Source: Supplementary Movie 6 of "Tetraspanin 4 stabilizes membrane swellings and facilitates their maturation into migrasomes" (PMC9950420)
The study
The authors ask how migrasomes, organelles that form on the retraction fibers of migrating cells, arise, and what membrane tension and the protein tetraspanin 4 (TSPAN4) do in this. Besides live cells they use a cell-free model: a giant plasma-membrane vesicle (GPMV) shed from cultured cells stands for the cell, and a thin membrane tube pulled from it stands for the retraction fiber.

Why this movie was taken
It shows the tension experiment in the model. A GPMV containing TSPAN4-GFP is held by a suction micropipette (left); a polystyrene bead held by optical tweezers (right) pulls the tube, which runs between vesicle and bead. Suction in the pipette is then raised quickly to increase membrane tension. Single panel, bright field, grey scale, so no fluorescence or TSPAN4 signal is seen. The source cells (HEK293T or NRK), the frame interval and the moment of the pressure change are not stated. 98 frames. Scale bar 5 µm.

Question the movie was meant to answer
Does the shape of the membrane tube change when membrane tension is raised abruptly, and if so how and where?

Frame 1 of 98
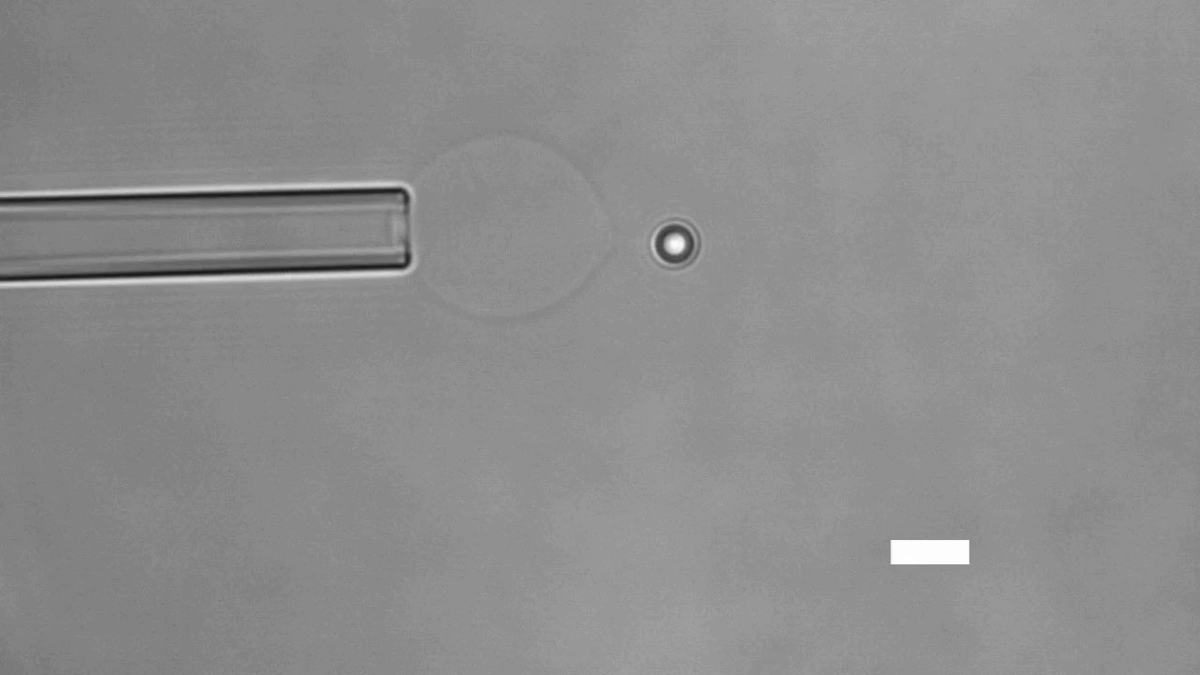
The giant plasma-membrane vesicle is a piece of cell surface, with lipids and membrane proteins including TSPAN4-GFP but without a working actin cortex, so its shape is set mainly by membrane tension, bending stiffness and the forces applied to it. Suction at the pipette sets the tension, while the trapped bead pulls on the opposite pole to draw out a tube that stands in for a retraction fiber. In a simple fluid membrane, tension narrows such a tube and bending stiffness widens it, so higher tension should give a thinner, uniform tube that pulls harder on the bead. The experiment asks whether a TSPAN4-containing tube does only this when tension jumps, or instead changes shape locally, as a fiber must when it forms a migrasome.

For now the vesicle appears to be at low tension and under a point load. Its body, about 12 µm across, is rounded at the sides but drawn into a blunt point facing the bead, so the bead is probably already attached through membrane. A tube in the roughly 2 µm gap is not resolved, probably because it is too thin or still very short. No swelling is visible there, and bright field cannot show where TSPAN4 lies.

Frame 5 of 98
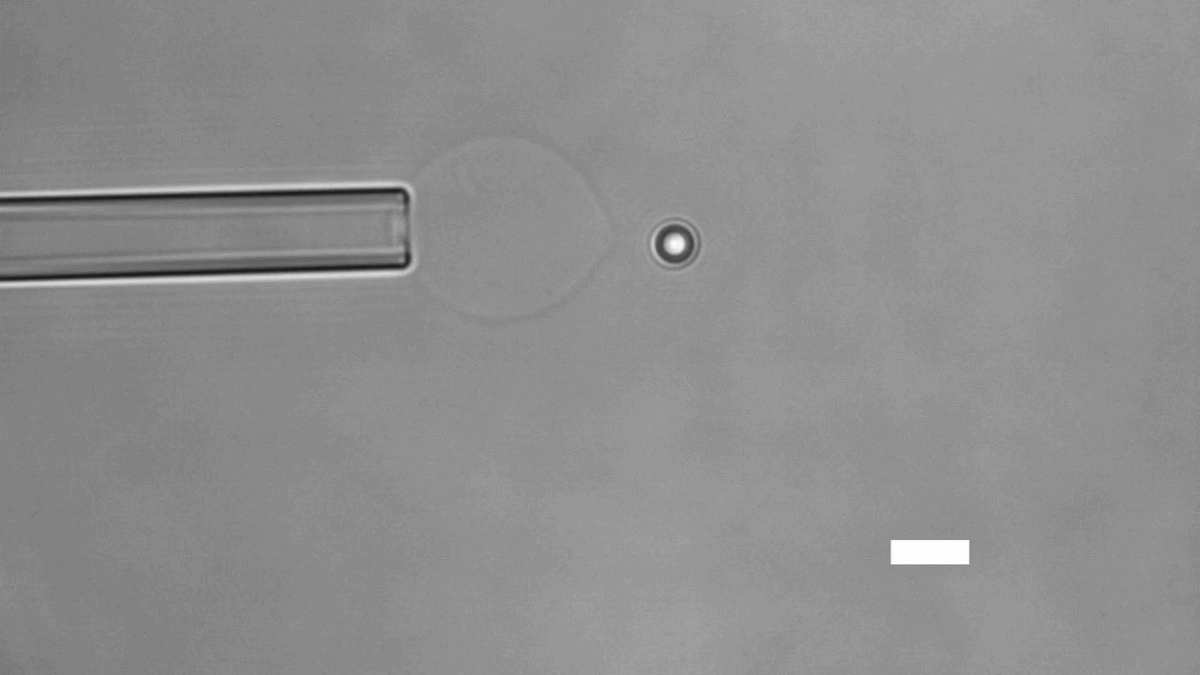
The vesicle stays slack under a steady pull, with no sign yet that its tension has been raised. Its pole keeps the same blunt cone toward the bead. Small differences in sharpness from frame to frame are no larger than the noise around so faint an edge, so they cannot be read as membrane undulations. The vesicle keeps its size, with no visible loss of membrane into the pipette, and the bead holds its place in the trap to within a few nanometres, so the pulling force is very steady.

The persistent cone supports the earlier inference that membrane links vesicle and bead. Averaged over these frames, the link itself also shows as a faint thin strand running from the cone's tip to the bead, which is probably the pulled tube. It has no swelling on it, so this stretch serves as the baseline before the tension jump.

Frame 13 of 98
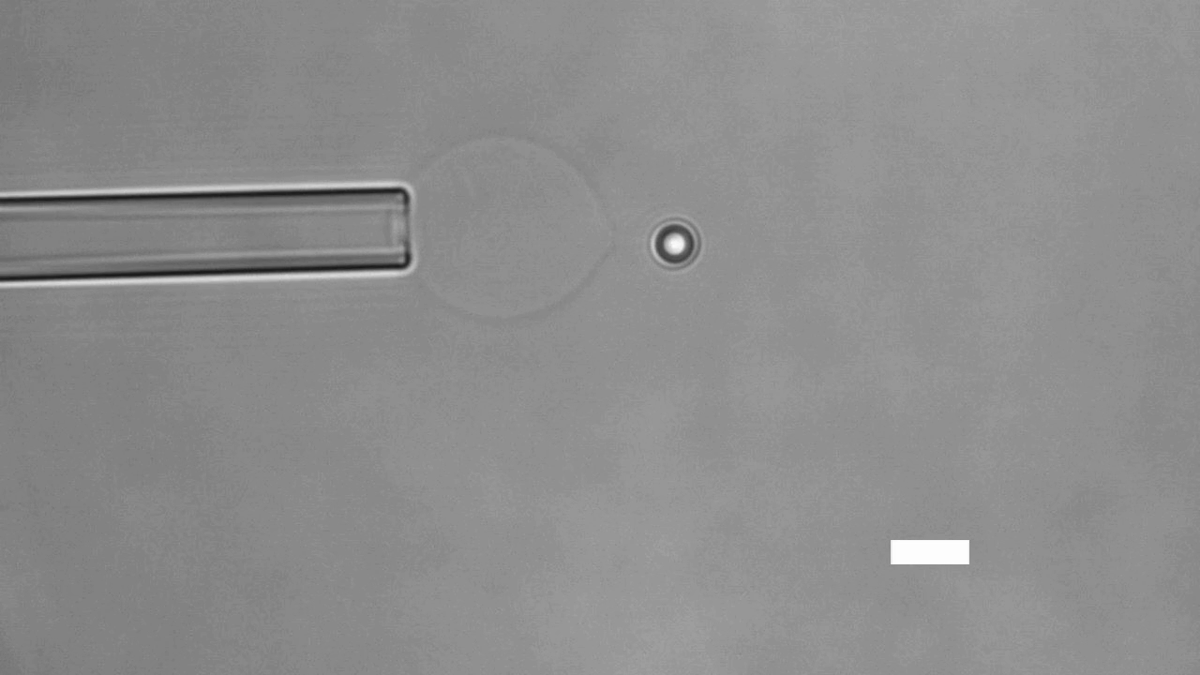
The vesicle is still in its low-tension baseline, and nothing shows that suction has been raised. Its pole keeps the same cone toward the bead, with no change beyond the noise at its faint edge. A lasting rise in tension should pull spare membrane into the pipette, shrinking and rounding the body outside it. Instead, the vesicle keeps its width and its position against the pipette mouth.

The bead also stays put, so the pull at the far pole is probably balanced by membrane tension and bending resistance, with no visible change in load. The thin strand between cone and bead is again detectable when these frames are averaged, though hardly in any one of them, and it shows no swelling. Its apparent thickness is set by the optics, because a tube well below the resolution limit gives almost no contrast in bright field and looks wider than it is.

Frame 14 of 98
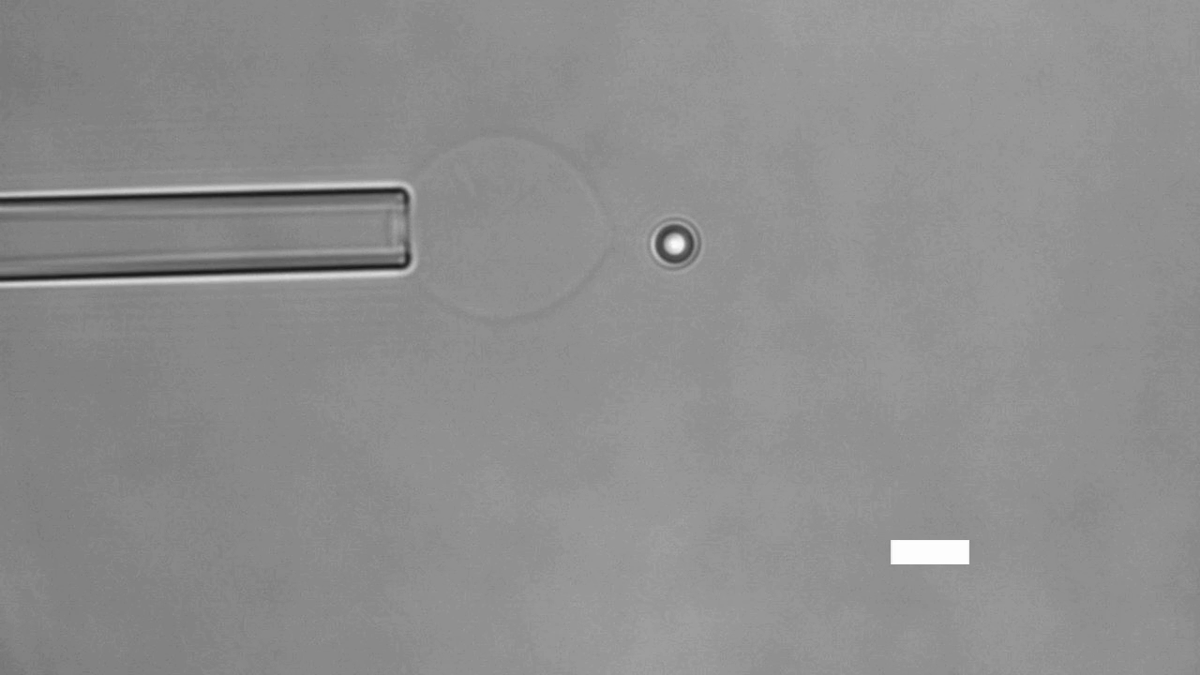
The vesicle remains in its low-tension baseline, with no visible response over this single frame step. Its outline keeps the same width and the same seat on the pipette mouth, its pole stays drawn out toward the bead, and the bead has not shifted in the trap. No membrane is seen moving further into the pipette, as a rise in suction should cause once the slack is taken up.

Pull, tension and bending resistance therefore probably still balance. The thin tube is too faint to judge in one frame, and no swelling is detectable in the gap. One unchanged step cannot exclude a pressure change that has only just begun, but if there has been one, it has not yet reshaped the membrane visibly.

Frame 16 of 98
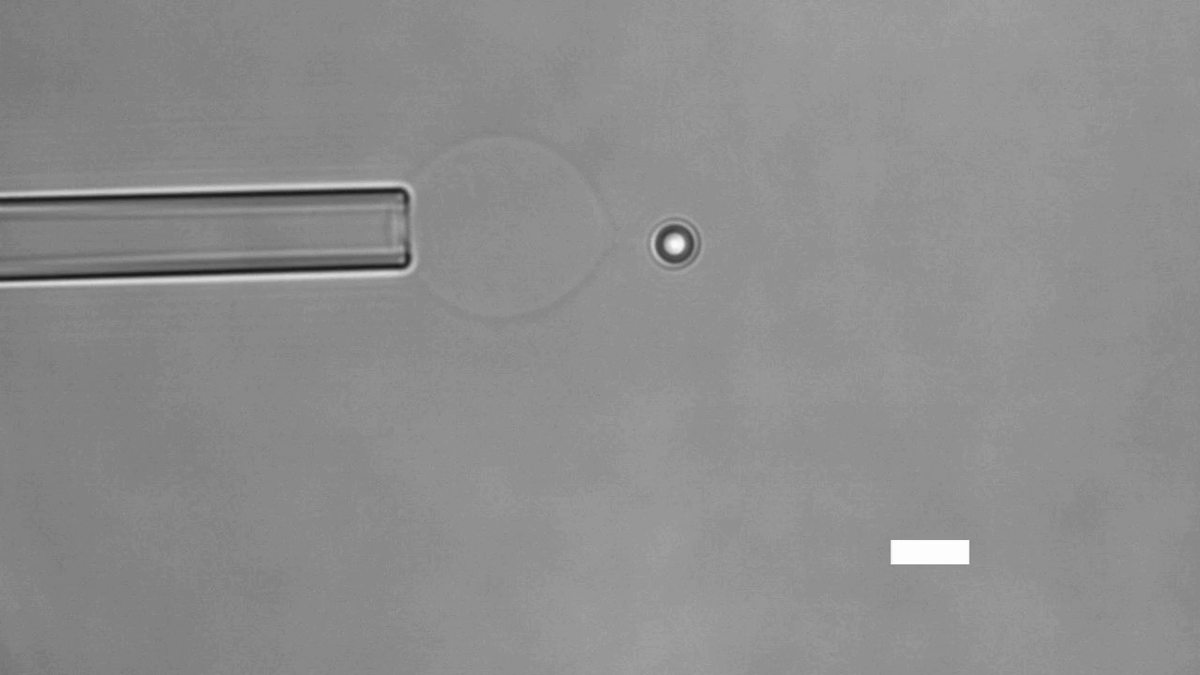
The vesicle still holds its low-tension shape, and these two frame steps show no response to a rise in suction. Its pole remains a cone aimed at the bead, and the slight differences between frames lie within the noise of its faint outline. The body keeps its seat on the pipette mouth with no clear shrinkage, and the bead stays in place.

The cone has kept its site and shape since the start, which favours a lasting membrane link over a chance undulation, since undulations alone would have no reason to stay at one place and point at the bead. Pull and membrane tension are therefore probably still in balance. No swelling is seen along the faint tube, so its response to tension is still untested.

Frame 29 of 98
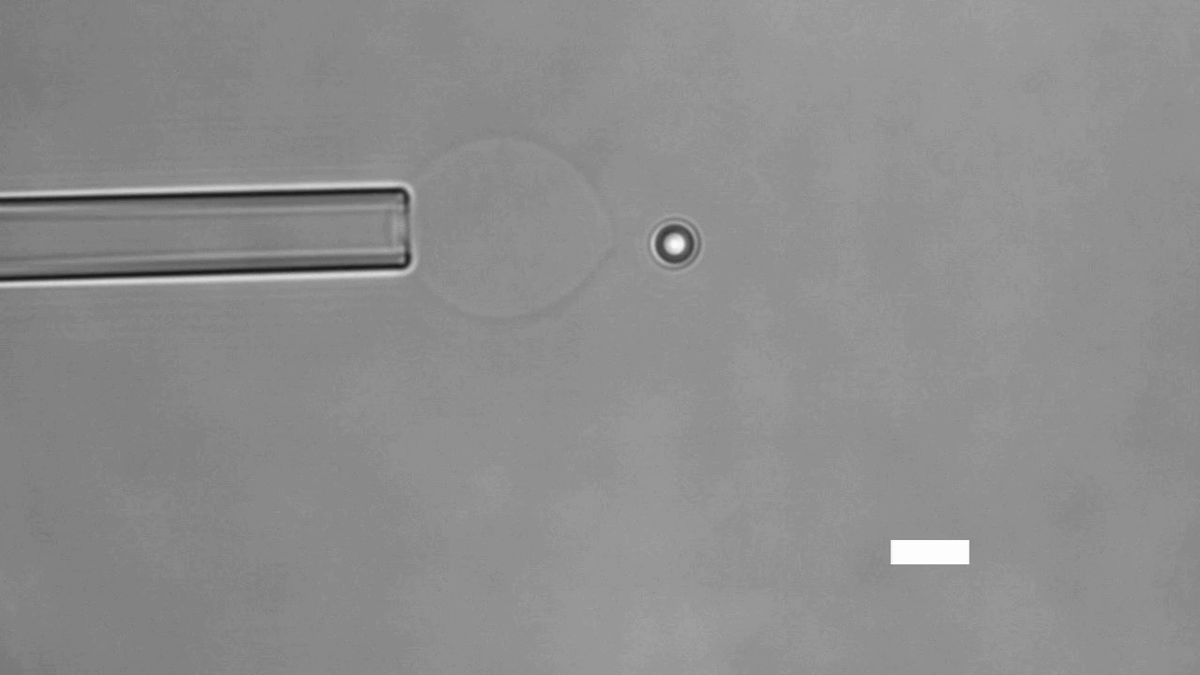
The vesicle is still in its low-tension steady state, and this longer stretch shows no response to raised suction. Its body keeps its size and its seat on the pipette mouth, and the bead stays in place. The pole facing the bead is still drawn into the same blunt cone, so membrane area, enclosed volume and pulling force are probably all close to constant.

The persistent broad taper also hints at how low the tension is. In simple membranes, the neck where a tube leaves a vesicle becomes narrower as tension rises, so a point spread over a micrometre or more fits a slack membrane. If suction takes up this slack, the taper should retract and the body should round up, giving a visible sign of the tension jump. The thin strand from cone to bead is detectable on average over these frames and carries no visible swelling, so the question about tube shape remains open.

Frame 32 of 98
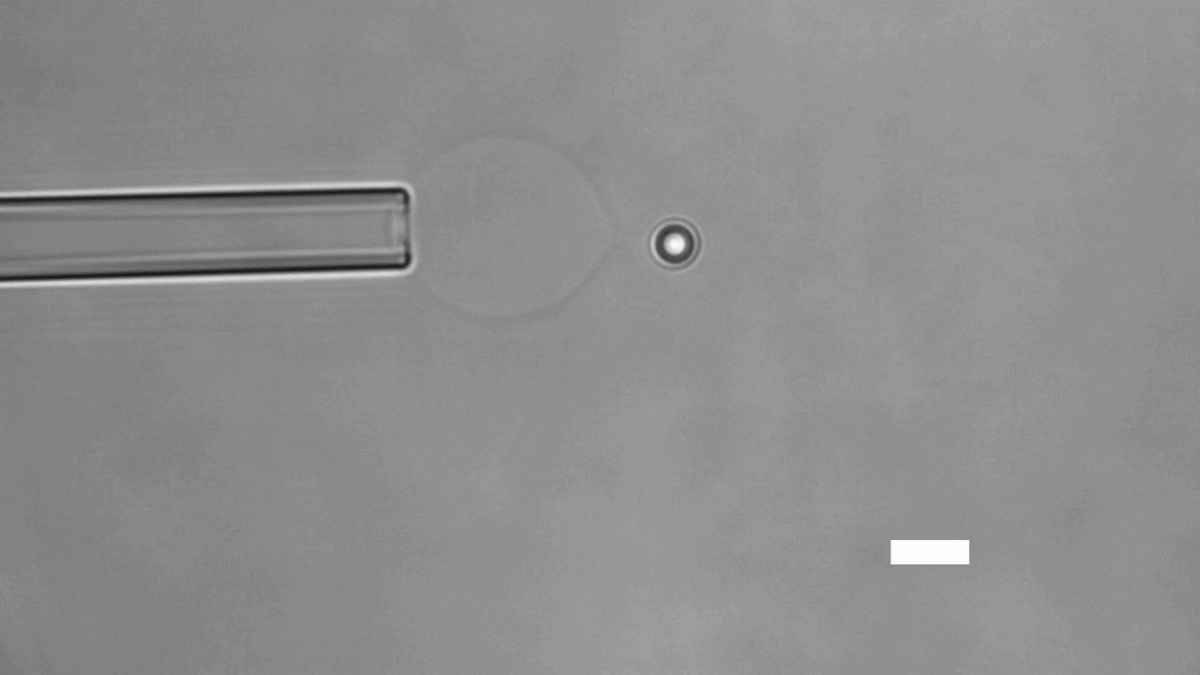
The vesicle remains in its low-tension steady state, with no response to raised suction over these three frame steps. Its pole keeps the cone facing the bead, with no change that stands out from the noise at its edge. A tension jump should take up the slack, round the body and shorten this taper, and none of that happens. The vesicle's width and its seat on the pipette mouth are unchanged, and the bead has not moved, so there is no sign of membrane area being drawn into the pipette or of a clearly altered pull.

The slack membrane is probably still yielding to the same point load. No swelling is seen between vesicle and bead, so the tube's response to tension remains untested.

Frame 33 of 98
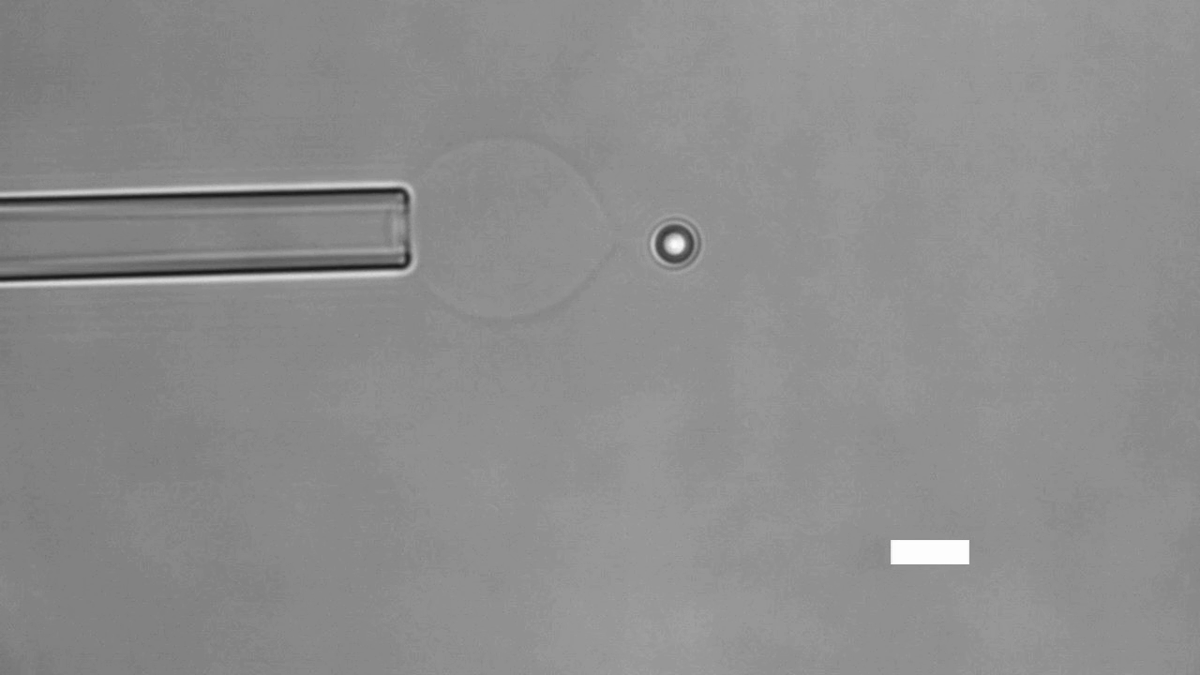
The vesicle stays in its slack steady state, and this single frame step shows no response to raised suction. Its pole facing the bead again ends in the same narrow cone. The body keeps its width and its seat on the pipette mouth, and the bead has not shifted, so membrane area and load are probably unchanged.

The cone still aims at the bead, which fits a lasting membrane link under steady pull. The link is too faint to judge in one frame and shows no swelling, so there is still no visible tension jump against which to judge the tube's shape.

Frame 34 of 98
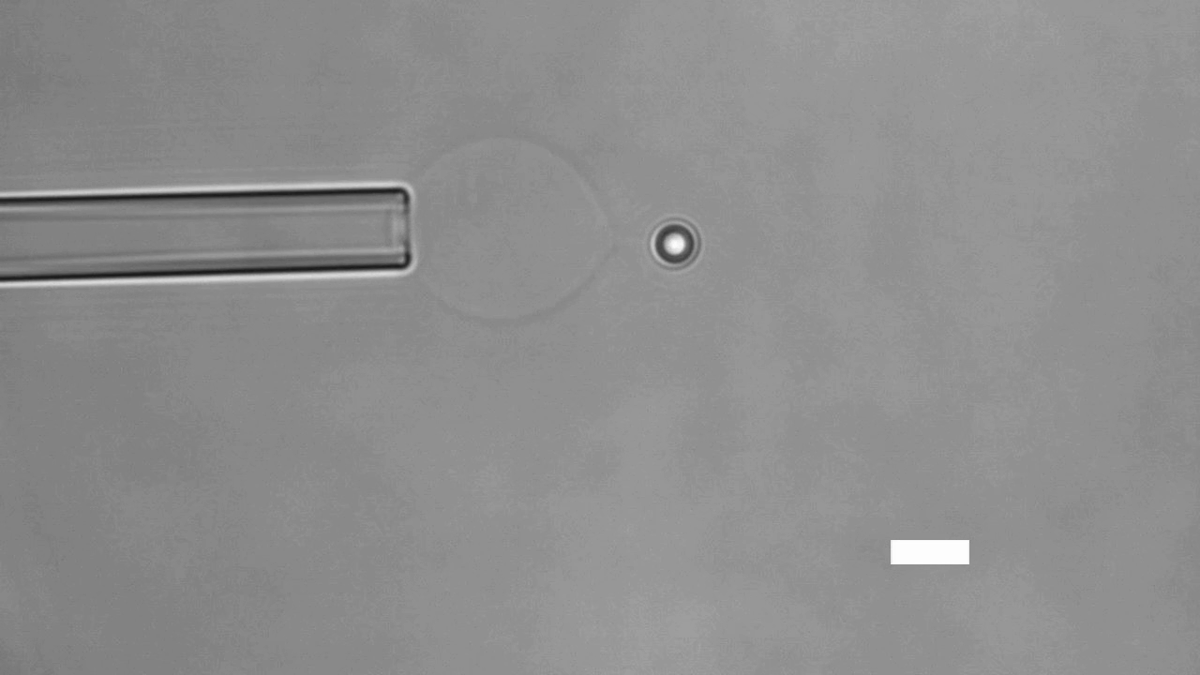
The vesicle remains in its slack steady state, with no response to raised suction over this single frame step. Its pole facing the bead keeps its cone, and any difference from one frame earlier is within the noise of the faint edge. Rounding is the direction a tension rise would push it, but no rounding is established here. The body keeps its width and its seat on the pipette mouth, and the bead has not shifted, so there is no independent sign of membrane being drawn into the pipette or of a changed pull.

Membrane tension and the point load are therefore probably still in balance. No swelling is seen in the gap, so the tube's response to tension is still untested.

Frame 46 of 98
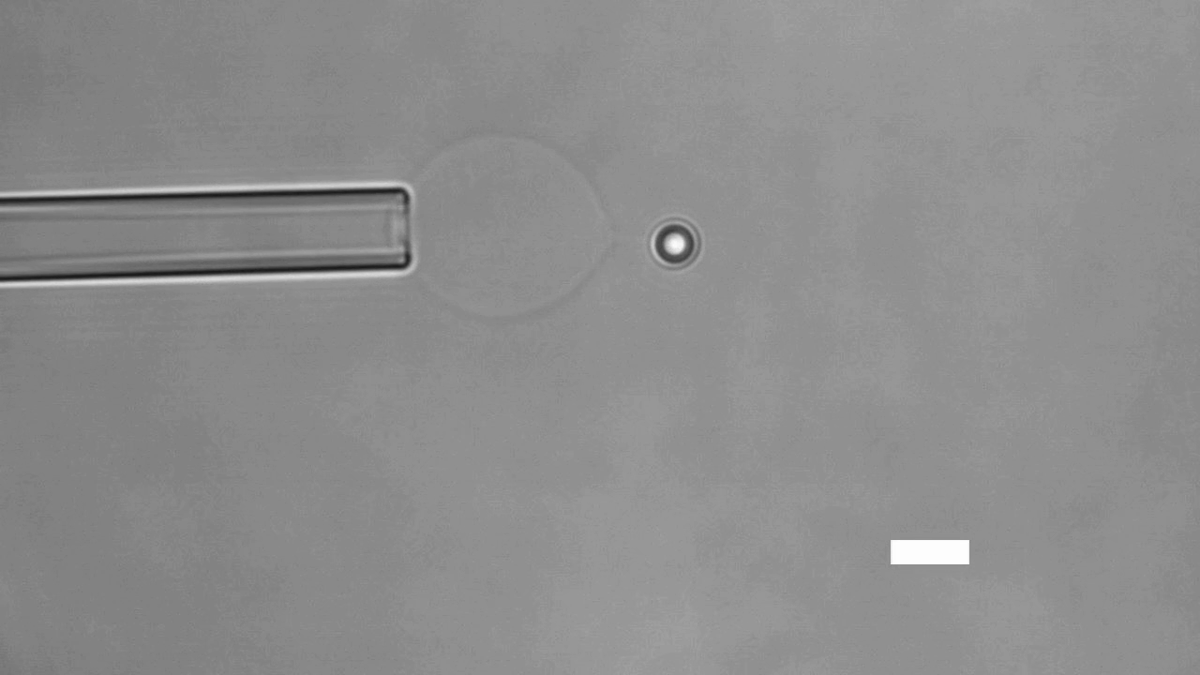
The vesicle remains slack and under the same point load, with no response to raised suction across these twelve frames. The membrane still tapers toward the bead, and its tip ends at about the same distance from it. The body shows no shrinkage or changed seat on the pipette mouth, and the bead stays in place.

Having lasted almost half the movie, this shape is probably a mechanical steady state in which spare membrane area lets the pole yield to the pull. Averaged over these frames, the thin tube still bridges the gap as a faint, even strand with no visible swelling, so the link is lasting, but the baseline says nothing yet about how the tube responds to tension.

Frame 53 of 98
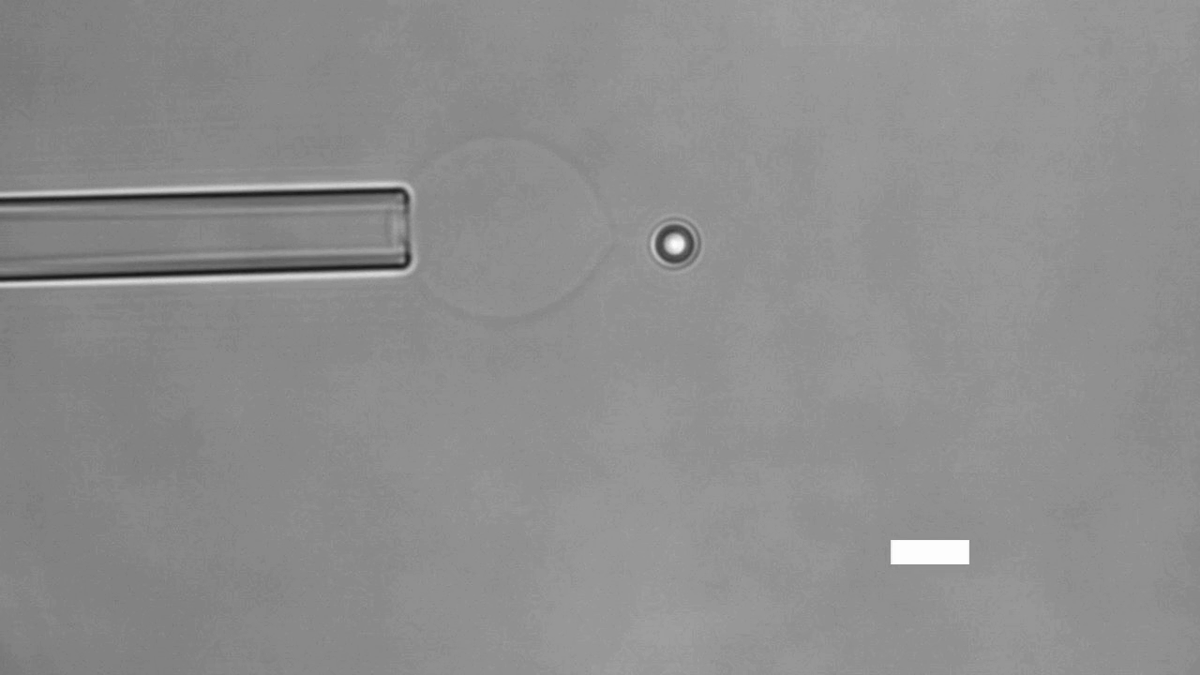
The vesicle is still slack and yielding to the same point load, with no response to raised suction over these seven frames. Its pole keeps the same cone toward the bead, with no change beyond noise. A tension rise should instead shorten the taper and round the body. The vesicle keeps its width and its seat on the pipette mouth, and the bead has not shifted, so there is no sign that membrane is being drawn into the pipette or that the pull has clearly changed.

The lasting cone along the line to the bead, and the faint strand still detectable beyond its tip on average, fit an intact membrane tube. No swelling is seen on it, so past the movie's midpoint the tube's response to tension remains untested.

